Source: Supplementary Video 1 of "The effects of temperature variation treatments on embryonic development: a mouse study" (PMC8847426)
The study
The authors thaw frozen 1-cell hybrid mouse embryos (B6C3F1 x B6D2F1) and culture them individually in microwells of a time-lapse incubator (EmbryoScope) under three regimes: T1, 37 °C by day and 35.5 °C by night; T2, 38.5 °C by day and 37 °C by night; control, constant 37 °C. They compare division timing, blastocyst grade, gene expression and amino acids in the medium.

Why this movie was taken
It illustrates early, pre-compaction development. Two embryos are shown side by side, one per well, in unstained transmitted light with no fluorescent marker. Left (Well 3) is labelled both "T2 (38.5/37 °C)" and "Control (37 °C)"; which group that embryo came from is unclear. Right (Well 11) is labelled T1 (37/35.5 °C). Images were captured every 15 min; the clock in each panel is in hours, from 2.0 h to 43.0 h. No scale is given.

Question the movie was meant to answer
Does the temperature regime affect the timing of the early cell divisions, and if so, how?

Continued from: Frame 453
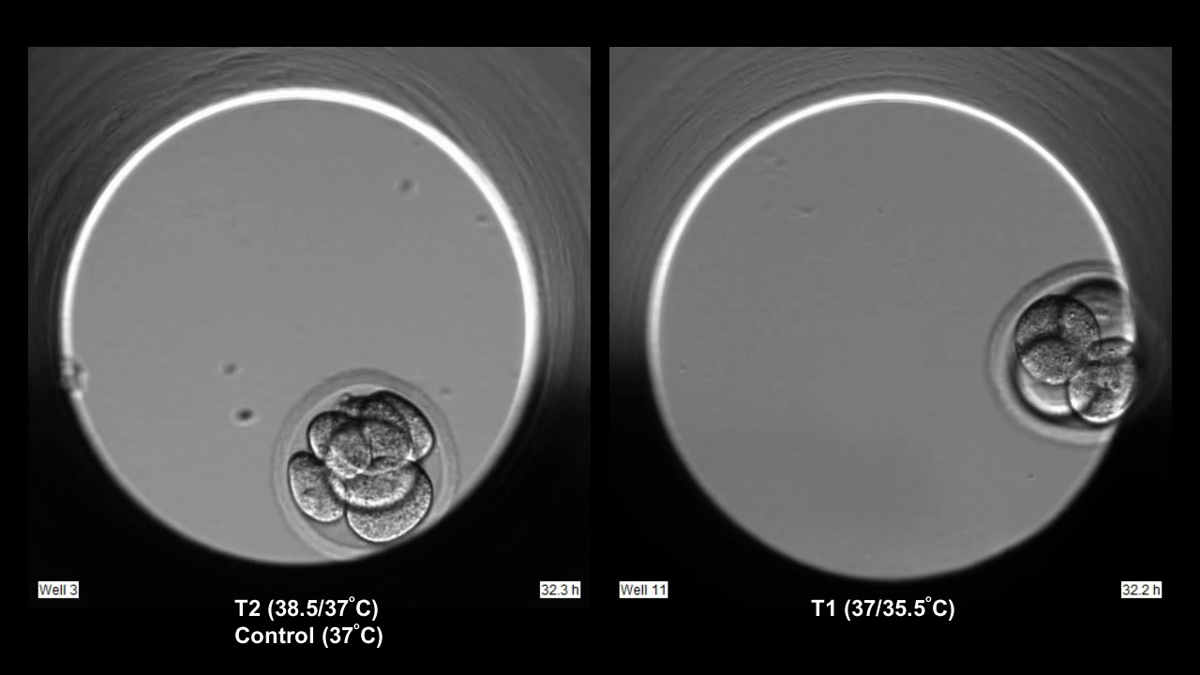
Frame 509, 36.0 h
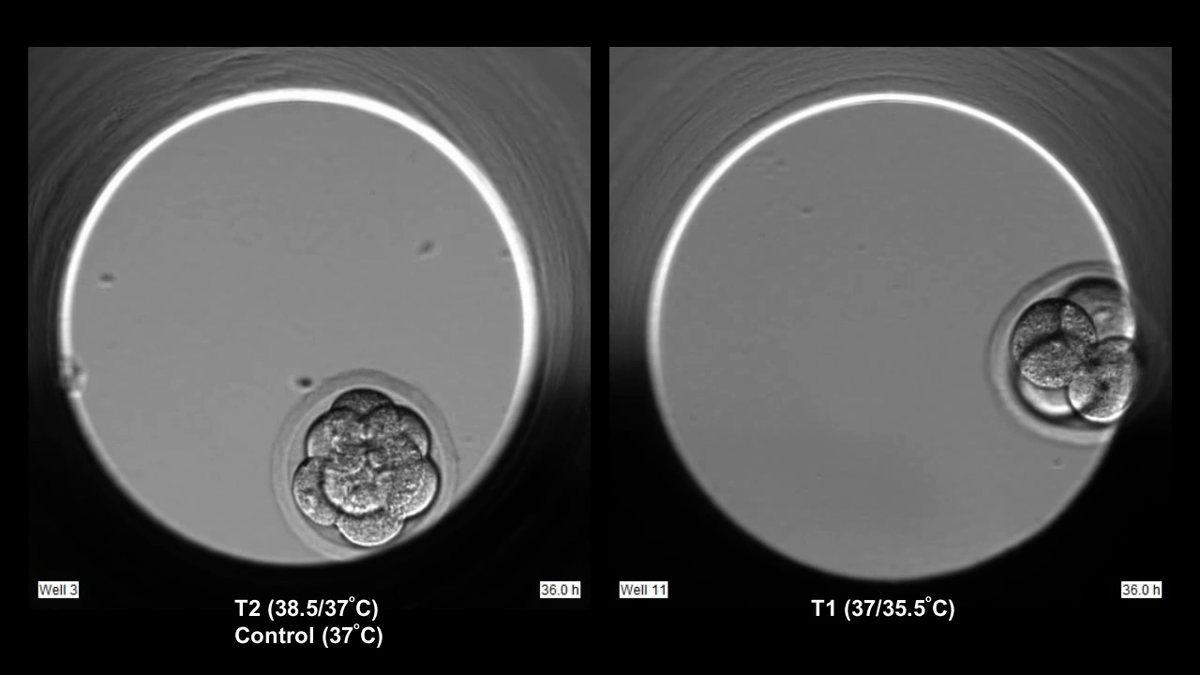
The Well 3 embryo completes its third cleavage and reaches eight cells at 33.1 h (t8), about 10.5 h after t4. The two large lower cells are the last to go: the outermost is indented at 32.5 h and split by 32.6 h, and the central one gives way to smaller daughters between 33.0 and 33.1 h. All four blastomeres therefore divided within about an hour of each other.

The eight cells then settle into a rounder cluster. By 36.0 h their inner borders are harder to trace, probably because the cells press more closely together, though focus could contribute. The scalloped outer outline shows that compaction is not complete. In mouse embryos generally, E-cadherin adhesion and cortical actomyosin tension flatten the cells some hours after this stage.

T1 still appears to have four cells, which shift only slightly. At about 9.5 h after t4 it is near its expected division but not overdue, so its lag does not yet show a slower third cycle.

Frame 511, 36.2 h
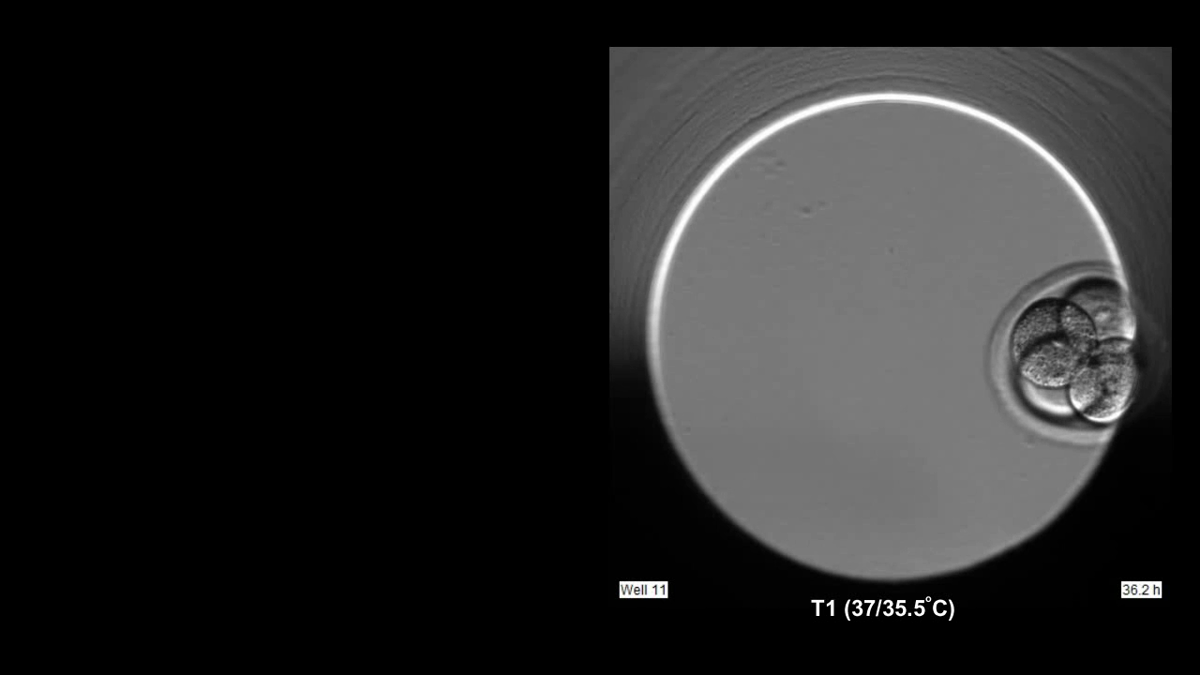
The T1 embryo still appears to be in its third cell cycle, with about four large granular blastomeres and no new furrow in these 15 minutes. At about 9.7 h after t4, it has already passed the time at which Well 3's first blastomere divided (about 9.5 h) and is nearing Well 3's eight-cell time (10.5 h). The one blastomere seen clearly against the well wall holds a rounded central body, probably a nucleolus or nucleus, so this cell at least is still in interphase, probably G2. Cells overlapping in depth and the well wall hiding one side make the count and the stage of the others uncertain. Its outlines remain distinct and rounded, so it has not compacted.

Well 3's recording stops after 36.0 h, which says nothing about that embryo's health. It was last seen at eight cells with a scalloped outline, so its full compaction is not shown. T1 already trails it to eight cells by at least 3.1 h, a delay that the longer second cycle and later first cleavage explain. Whether cooler culture also slows the third cycle depends on when T1 divides next.

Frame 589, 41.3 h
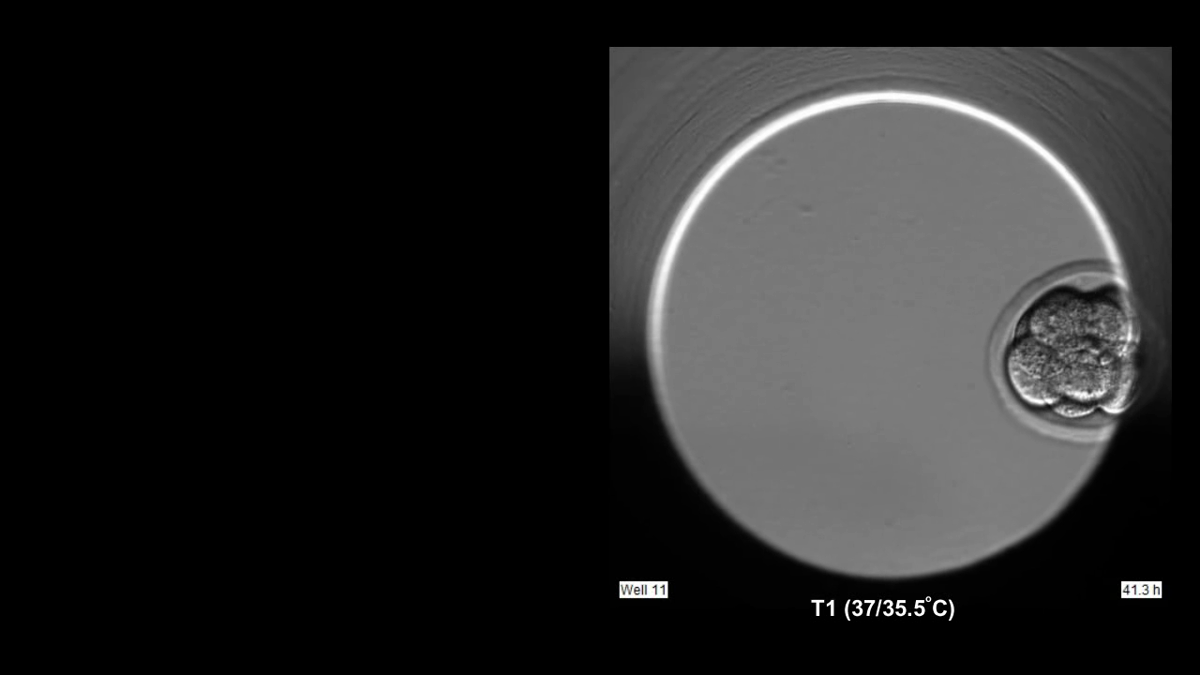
The T1 embryo completes its third cleavage: its first blastomere divides between 37.2 and 37.5 h (t5), and it reaches eight cells at 38.8 h (t8). The blastomeres divide out of step, with smaller daughters crowding one side at 37.8 h while a large cell against the well wall is still undivided. That last cell keeps its rounded central body until 37.8 h, loses it by 38.2 h, and cleaves at 38.8 h, so its nuclear envelope probably broke down well after its sisters had divided. Each cell probably crosses its own CDK1 threshold, inheriting some of the stagger from the previous division.

T1 took about 12.3 h from t4 to t8, against 10.5 h in Well 3, so its lag has grown to about 5.7 h. This fits a slower third cycle in cooler culture, but individual variation remains possible.

By 41.3 h T1's blastomeres press together, with inner borders fading and the notches between neighbours shallower. Adhesion is probably increasing toward compaction, as E-cadherin and cortical tension drive it in mouse embryos, but the scalloped outline shows it is not complete.

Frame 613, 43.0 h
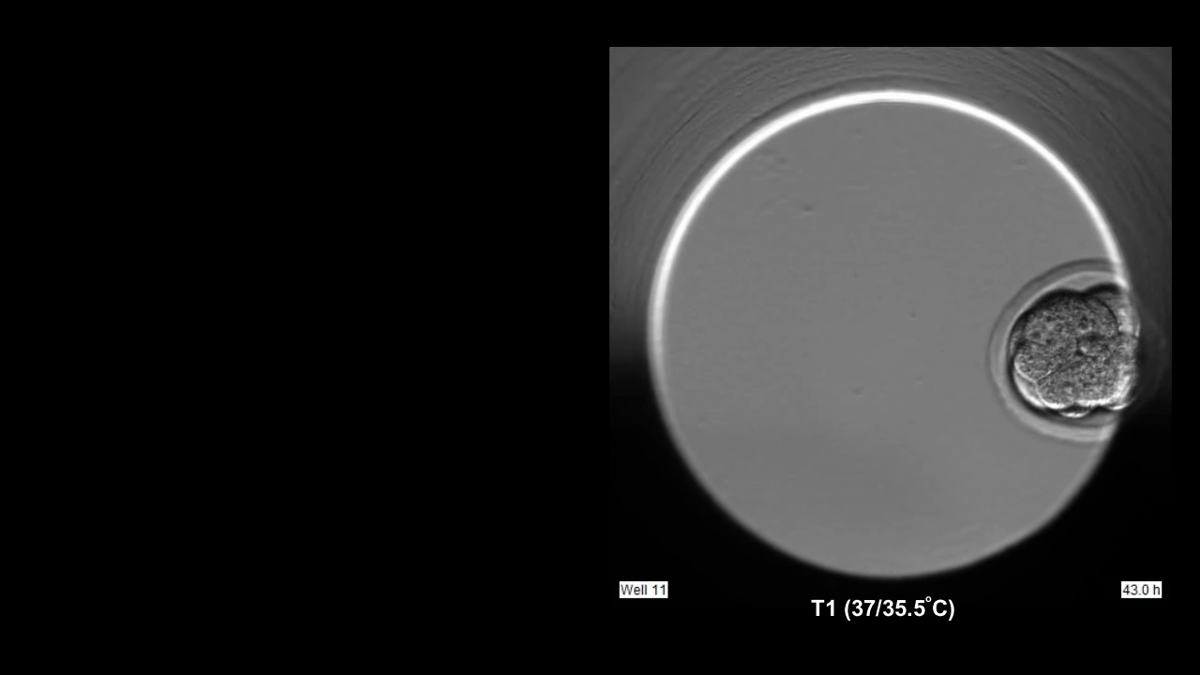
The T1 embryo begins to compact, its separate blastomeres drawing together into a more continuous cell mass about 4 h after t8. The change is gradual: the deep notch between the upper and outer-left cells becomes shallow by about 42.5 h, and by 43.0 h that side is a nearly smooth curve. Inner borders are mostly faint, and no new furrow appears. In mouse embryos generally, E-cadherin adhesion and actomyosin tension at the outer cortex flatten the cells together as they polarise, preparing for the inner-outer split that founds inner cell mass and trophectoderm. That is probably happening here, though polarity cannot be seen. Notches remain at the top and bottom, so compaction is still incomplete.

Well 3's recording stopped before a matching stage, so compaction timing cannot be compared. For the cleavages, T1's growing lag fits slower cycles in cooler culture, but one embryo per side, with Well 3's group unclear, cannot establish it.

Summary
Each embryo divides one large egg into smaller blastomeres without growth, inside a zona pellucida that holds them together. The Well 3 zygote cleaved between 4.1 and 4.3 h. The T1 zygote rounded up and lost its central nuclear body at about 3.6 h, furrowed at 5.1 h and was two cells by 5.3 h. Both then spent a long second cycle at two cells, when mouse embryos generally activate their genome; this movie cannot show transcription. Both passed briefly through three cells: Well 3 had three at 22.5 h and four at 22.6 h, T1 three at 26.0 h and four by 26.5 h. The third cycle was roughly half as long: Well 3 reached eight cells at 33.1 h and T1 at 38.8 h. Between divisions, the blastomeres rolled and repacked within the zona, still loosely attached. T1's cells then pressed together, and by 43.0 h their borders had faded and their outline was smoother, probably through E-cadherin adhesion and cortical tension. Compaction was incomplete. Well 3's recording ended at 36.0 h, with eight cells and a scalloped outline.

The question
The movie answers partly. T1's lag grew from about 1 h at two cells to nearly 4 h at four and 5.7 h at eight. Its second cycle lasted about 21.2 h against 18.3 h, and its third about 12.3 h against 10.5 h. The 7.1, 25.5 and 36.0 h frames show this best: both at two cells, then four against two, then eight against four. A growing lag fits slower cycles in cooler culture, rather than only a later stage at thaw. In other mouse work, 35 °C during the first day lengthened the second and third cycles even after return to 37 °C (PMC12028014). With one embryo per side, individual variation or freezing damage could do the same. Well 3's unclear group prevents separating T2 from control.

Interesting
1. T1's second and third cycles were both about 15–17% longer. Temperature may scale the whole cycle rather than delay one checkpoint or genome activation. Confidence is low, because there is one embryo per side, although the times are good to about a quarter of an hour. Many embryos at constant temperatures, with FUCCI or PCNA reporters, would show which phases stretch.

2. T1's blastomeres spread their third division over about 1.5 h, against about 1 h in Well 3. Cooling might widen cell-to-cell differences in mitotic entry, and division order could bias later inner or outer position. Confidence is low, since the difference is only two or three images. Histone-H2B tracking in replicate embryos, followed to CDX2 and SOX2 staining, would test both.

3. Central nuclear bodies disappeared before cleavage: 1.4–1.6 h before in the T1 zygote, but only 0.7–1.2 h before in Well 3's two-cell blastomeres, and 0.5–1.0 h before in T1's last four-cell blastomere. They probably mark nuclear envelope breakdown without a label, and the durations match the long first and shorter second mitosis known in mouse (PMC5575289). T1's first mitosis was not obviously prolonged, so any slowing may lie in interphase. Confidence is moderate for the marker, since T1's zygote also rounded up and Well 3's two cells lost their bodies in the order they divided, and low for the interphase idea. Matched transmitted-light and lamin or nuclear-import reporter imaging would check it.

